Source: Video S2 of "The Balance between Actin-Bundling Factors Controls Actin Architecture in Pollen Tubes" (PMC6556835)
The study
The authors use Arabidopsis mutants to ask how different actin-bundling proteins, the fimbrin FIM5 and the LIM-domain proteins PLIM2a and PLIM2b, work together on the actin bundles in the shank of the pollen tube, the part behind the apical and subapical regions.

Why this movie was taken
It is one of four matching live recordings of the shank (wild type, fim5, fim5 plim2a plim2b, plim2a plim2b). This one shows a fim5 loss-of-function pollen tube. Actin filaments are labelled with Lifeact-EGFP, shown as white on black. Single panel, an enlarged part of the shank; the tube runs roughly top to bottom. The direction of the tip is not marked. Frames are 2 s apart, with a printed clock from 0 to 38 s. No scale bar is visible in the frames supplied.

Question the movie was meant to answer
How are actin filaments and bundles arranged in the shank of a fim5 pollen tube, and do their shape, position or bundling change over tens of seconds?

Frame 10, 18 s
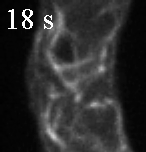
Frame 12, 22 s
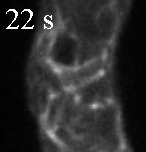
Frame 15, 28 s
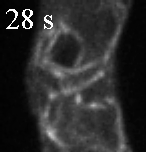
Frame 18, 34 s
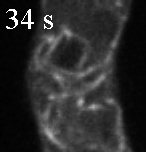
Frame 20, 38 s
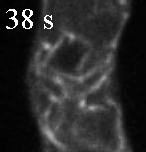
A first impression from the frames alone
A dark compartment goes from oval to a near-quadrilateral as straight actin strands frame it. Seen: an oval space darkens at 16 to 18 s, rounds and widens by 20 to 24 s, then gains straight sides and distinct corners by 28 to 30 s and keeps them while it shifts along the tube. Known: a membrane-bound body under its own tension tends to round up, so lasting flat sides need an outside load or a constrained membrane. Inference: the strands are probably tensed by myosin or by anchorage and flatten a soft vacuole between them, so the compartment would work as a natural force gauge for bundle tension. A section rising through a lobed vacuole could also change the outline. The background does not mention bundles shaping an organelle.

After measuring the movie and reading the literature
Actin strands around a growing dark pocket
In the one mutant movie available, one dark pocket about 2 micrometres wide appears and widens while the actin strand on one side of it moves outward; the actin frame looks four-sided, but the pocket itself did not measurably become more four-sided, so the movie does not show strands squeezing it flat.

This rests on one pocket in one fim5 movie. The tests that would decide the matter (tonoplast marker, z-stacks, strand cutting, myosin inhibition) cannot be run on a single-channel, single-plane recording. The shape test that could be run came out against the first reader's claim.

Plant vacuoles lie among actin cables, and in fim5 pollen tubes those cables are slack and wavy. The first reader saw a dark pocket turn from oval to four-sided as straight strands framed it, and proposed that tensed strands flatten a soft vacuole.

The pocket is real. It darkens at frames 8-9, stays dark, grows and levels off at about 2 um (scale from the figure bar). Walls and focus are steady, and the paper prints the same frames.

Its outline does not become squarer. A quadrilateral fits the dark edge better than an ellipse in 3 of 12 frames, all early (11-13); the ellipse wins in the other 9, clearly in frames 14-20. The edge exponent falls over the same period while the actin rim's tends to rise, with overlap. Still, late outlines lie between the ellipse and rectangle controls, so some flattening remains, and the early squareness is partly noise. The eye's quadrilateral is thus mainly the frame of strands.

As the pocket widens, the strand on its right moves out about 1 um while the left one stays, which is not what squeezing predicts. A body entering or expanding beside a slack strand fits best, at about even odds. Against this, a faint dark patch lay on the far side of the strand in frames 5-8, so the strand may have swept across a body already there, and another area darkened at the same time, as a depth change would give. Pushing, depth and identity are untested.

The framed pocket is absent by eye from 3 of 3 other Lifeact movies, but the numerical comparison failed to separate WT, and no second fim5 movie exists. No genotype claim follows.

The source paper traces these very strands as curving bundles and attributes curving to lower rigidity (Fig. 3; also Fig. 2 and S6). The pocket is not mentioned in passages found. The nearest other opened work shows actin and NET4A shaping root vacuoles. What is left as new is one measured pocket: a rounded body inside a more angular strand frame. Interest is low.

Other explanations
1. Section or depth change through a body of fixed, possibly lobed shape: about 20%. For: darkening and growth then plateau, upper-right area darkening too. Against: focus measure elsewhere steady; does not by itself explain the travelling strand, unless that strand is also sectioned differently.
2. The strand moves by itself (streaming, myosin) across or off a body already there, uncovering it: about 15%. For: dark patches on both sides of it in frames 5-8. Against: total dark area keeps growing to about frame 17.
3. Taut strands flatten a soft vacuole (first reader): about 10%. For: near-straight sides at frame 16, squarer rim late, outline not a true ellipse. Against: dark edge not squarer when the straight sides appear, right strand moves outward, sides more curved by frames 18-20. Force never measured.
4. Decoding, drift or display artefact: under 2%; walls, brightness and focus steady, same sequence in Fig. 3A d.
Separate question, identity: sperm cell or nucleus instead of vacuole about 10%; size would allow it, no marker.

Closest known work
Nearest: PMC6556835 (opened, source), the same strands in the same frames as curving bundles; new here is only the outline and motion measured at one pocket. PMC4892729 (opened): fim5 filaments more curved in subapex and shank, lower rigidity suggested; no organelle shape in passages found. PMC6801981 (opened): NET4A, actin-binding, at constricted tonoplast, alters vacuole compactness in roots; same idea that actin shapes vacuoles, different cell and scale. PMC7227418 (opened): review, auxin-induced vacuole constriction depends on actin and myosin. PMC11211427 (opened): actin, microtubules and male germ unit movement in pollen, for the sperm/nucleus question. PMC7782417 (opened): vacuoles around sperm cells in pollen, ultrastructure. PMC10511709 (not opened, abstract only): NET4 and RabG3 link actin to tonoplast in guard cells.

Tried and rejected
Fixed-threshold contours: used for area, too ragged for shape. Fits with synthetic controls: used, but controls lack neighbouring strands and compress exponents above 3. Turn of about 20 degrees in the fitted outline: dropped, angle poorly fixed in a near-round shape. Darkest-point/median across movies: WT 0.35-0.43 overlaps the pocket at 0.35-0.41, so it fails as a test of absence. Corner gaps between rim and pocket: not measured. My earlier wording that corners are filled with cytoplasm and that the pushing is shown is withdrawn to inference. Literature searches gave no direct match for bundles flattening a pollen tube vacuole.

